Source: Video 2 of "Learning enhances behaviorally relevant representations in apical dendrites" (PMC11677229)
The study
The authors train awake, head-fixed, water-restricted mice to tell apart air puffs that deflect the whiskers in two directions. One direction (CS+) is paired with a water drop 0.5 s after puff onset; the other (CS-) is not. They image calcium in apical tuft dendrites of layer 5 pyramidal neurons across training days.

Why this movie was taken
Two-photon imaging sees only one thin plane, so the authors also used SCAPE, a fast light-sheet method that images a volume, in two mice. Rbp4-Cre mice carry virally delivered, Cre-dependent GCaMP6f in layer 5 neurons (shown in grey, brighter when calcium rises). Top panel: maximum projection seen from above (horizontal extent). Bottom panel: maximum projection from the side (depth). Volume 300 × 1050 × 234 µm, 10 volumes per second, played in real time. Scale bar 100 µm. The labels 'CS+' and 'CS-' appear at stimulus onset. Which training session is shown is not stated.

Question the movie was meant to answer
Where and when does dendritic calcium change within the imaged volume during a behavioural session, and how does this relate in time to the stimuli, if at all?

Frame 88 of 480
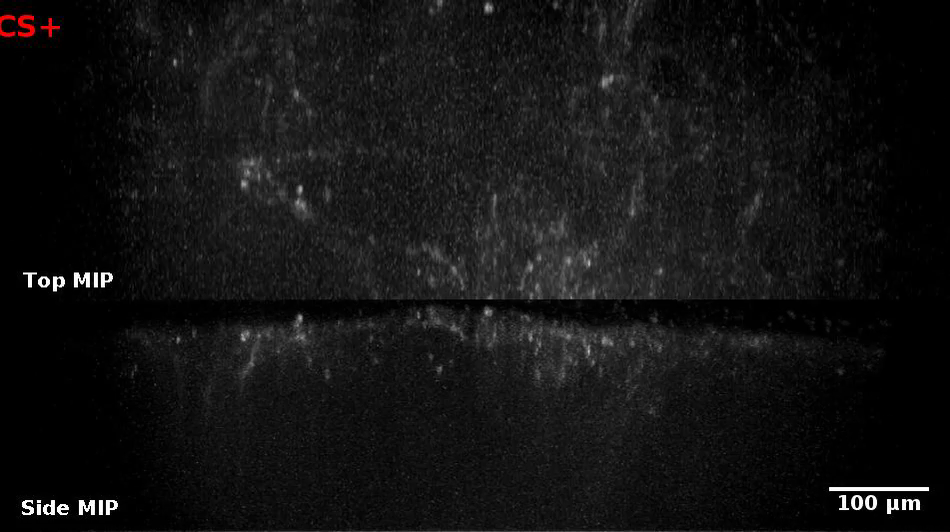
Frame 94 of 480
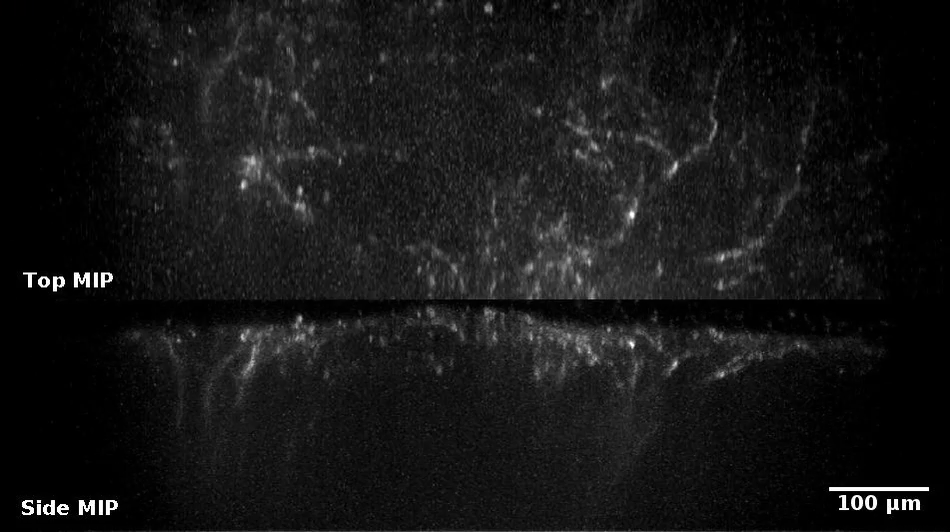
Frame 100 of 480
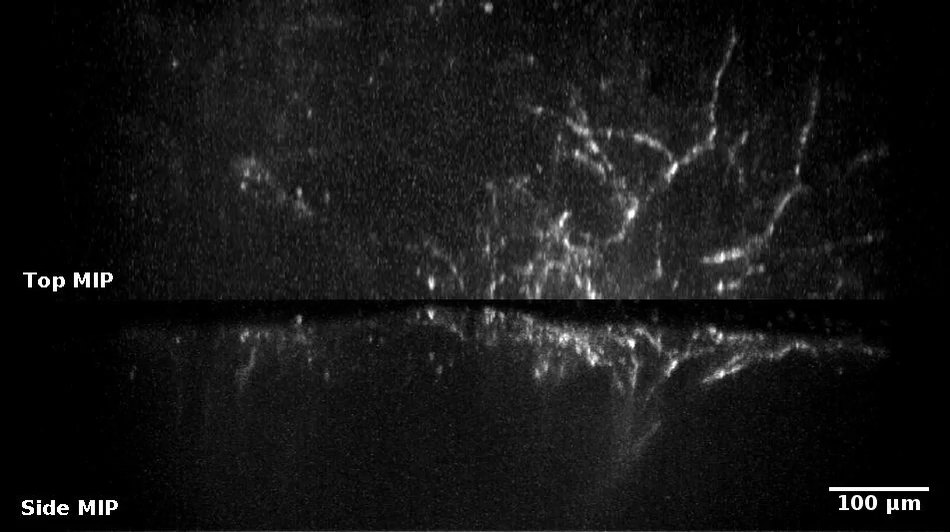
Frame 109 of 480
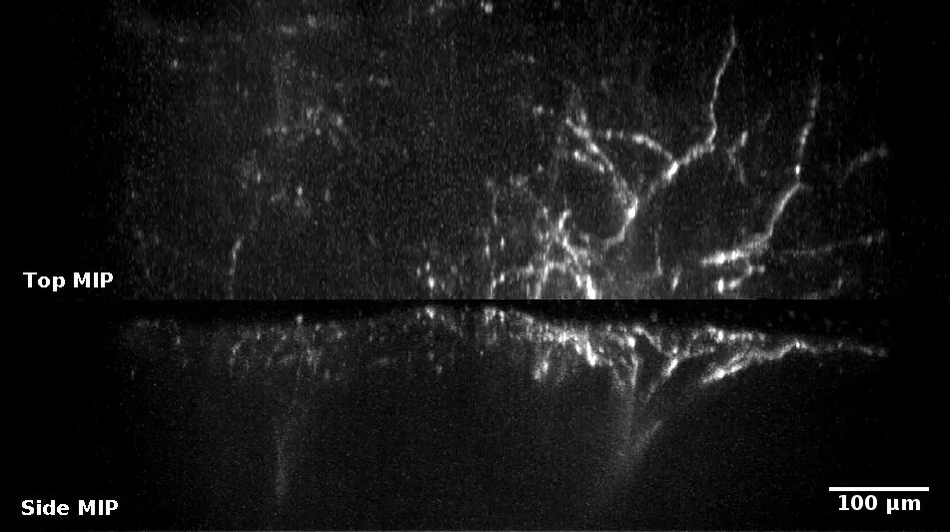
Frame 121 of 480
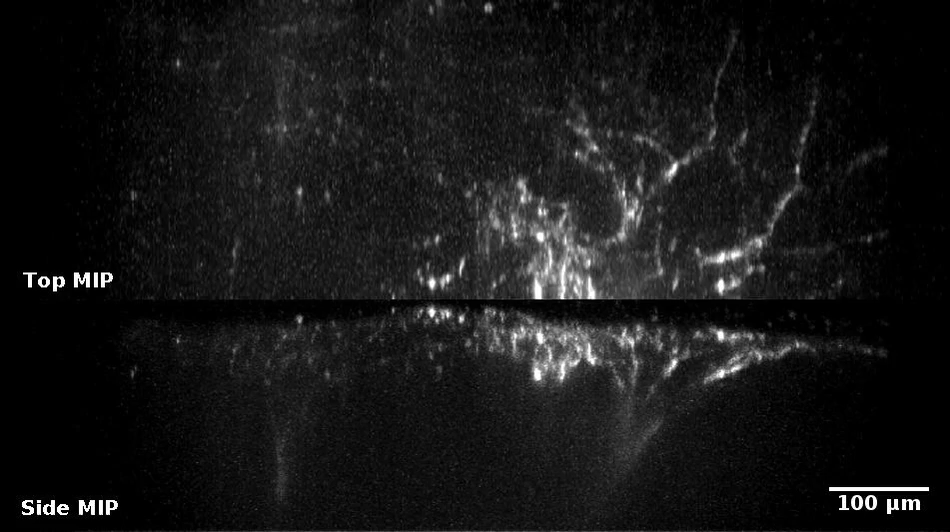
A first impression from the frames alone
The same weak set of dendrites seems to respond to both puffs with nearly the same timing, with or without water. Seen: the beaded branch and the near-edge branch light at about 0.7 s after CS+ (frame 82), are clear at 0.9-1.1 s (88, 94), and the beaded branch is fading at 1.3 s (100). After CS- structures in the same places are lit at 0.8-1.0 s (325-331) and the beaded branch is fading at 1.3 s (341). A faint diagonal row of points joins the two sites in both trials. The same patch returns weakly at about 3.0 s after CS+ (150-151). Inference: the late giant arbors attract the eye, but this dim set is the best candidate in the movie for a component locked to the puff and independent of reward. It could be driven by whisker feedback, arousal or puff-evoked whisking. Its return at 3 s suggests that an internal or behavioural event can recruit it too.

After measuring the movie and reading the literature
One dendrite set answers both puffs
In one 16-second clip, the same thin set of dendrite branches brightens about half a second after both the rewarded and the unrewarded air puff (2 of 2), but it also brightens four times with no puff, so it is a very active, unselective set and not a clean puff signal.

The tests that would settle the main claim cannot be run here: there is one trial of each puff, no omitted reward, and no whisking or licking record with the movie.

What is seen: the same dim dendrites light after 2 of 2 puffs. A beaded branch, a faint diagonal and an arc at the near edge brighten in the same pixels (difference-map r = 0.56, shifted null maximum 0.25). With common masks the arc reaches half its rise at 0.56 s after CS+ and 0.57 s after CS-, and the beaded branch at 0.66 and 0.63 s, with similar sizes. Against this, the first rise above baseline may be 0.1-0.2 s earlier after CS-, and another arbor overlaps the beaded branch in the CS+ trial. The image hardly drifts, control spots do not follow the set, and the side view agrees. Without any puff the two ends, about 260 µm apart, still rise and fall together (r = 0.89; random patches at most 0.60). One layer 5 tuft with its trunk out of view is the simplest reading, but it is inferred.

The wider claim, a component locked to the puff and independent of reward, is only partly supported. Of six events in 16 s, four have no puff: about 0.4, 5.0, 7.1 and 12.9 s. The reader noticed only the one at 5.0 s. The two puff events are the largest in the arc, and randomly placed events match latency this closely in 2-4% of draws; merely falling within 1.5 s of both puffs happens in 23-29%. A puff effect is likely but unproven. Water is not required, because CS- gives the same course. Yet after CS+ the rise starts at about the time of water, so that trial cannot show independence. The start is later than in Video 1 branches, 0.1-0.2 s, leaving room for whisking or arousal. A 2 s rhythm that could mimic matched latency is not significant (p = 0.07-0.29).

The set is not uniquely early: the large CS+ arbor begins near 0.9 s, but the CS- trunk begins at 0.3 s. About half of the pixels answering both puffs lie elsewhere.

The paper does not name this set, but plots its kind: tufts answering both puffs (Figs 3a, 4d, 5e, 6a) and firing between them (Fig 2c). Its rate, roughly 22 per minute, would be in the tail of Fig 5 supplement 1. The group's earlier study separates touch and reward peaks (PMC7001879). This is a real example of an ordinary unselective, very active tuft.

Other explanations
Percentages overlap.
1. Puff-evoked whisking, licking or arousal, not touch itself: about 35%. For: later start here than in Video 1 and firing without puffs. Against: the paper finds tufts on average weakly related to whisking and licking. Untested in this movie.
2. Chance overlap of frequent events with both puffs, or a free-running pattern of about 2 s: about 20%. For: 4 of 6 events have no puff; the puffs are 8.0 s apart, near four cycles of a fitted 2.06 s. Against: matched latency is rare by chance (2-4%); the rhythm itself is not significant once a refractory gap is allowed (p = 0.07-0.29; an earlier looser test gave 0.03), with residuals to 0.25 s and no beat near 8.7 s.
3. A layer 1 axon, or several cells together: about 20%. For: thin, beaded, no trunk in view. Against: length and coherence suit tuft branches; only layer 5 cells are labelled (which does not exclude their axons).
4. Motion, illumination or display artefact: under 3%. Drift is small, control spots do not follow, both projections agree.

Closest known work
PMC11677229 (opened; source) is nearest: unselective tufts answering both puffs, with events between trials. Left as new: only this set's matched single-trial timing and high event count, in one clip.
PMC7001879 (opened in passages): barrel cortex tufts show a short-latency touch peak and a separate reward peak, and some fire between trials. Differs: active pole detection, with no unrewarded puff.
PMC6974354 (abstract only): V1 layer 5 tufts show widespread, correlated transients, supporting the one-tuft reading. Differs: visual cortex.

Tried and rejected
A first search for control spots picked up burnt-in text and was redone inside tissue. Trial-specific masks for A were replaced by common masks because another arbor overlaps it in the CS+ trial. The 2 s rhythm looked mildly unlikely by chance (p = 0.03) but failed with better nulls. The first chance estimate for matched latency, 1.4%, came from 858 draws and is replaced by 2-4% from 30,000. The idea that the set is uniquely puff-locked was rejected: 4 of 6 events lack a puff and about half of the pixels answering both puffs lie elsewhere. Two searches gave no closer match.

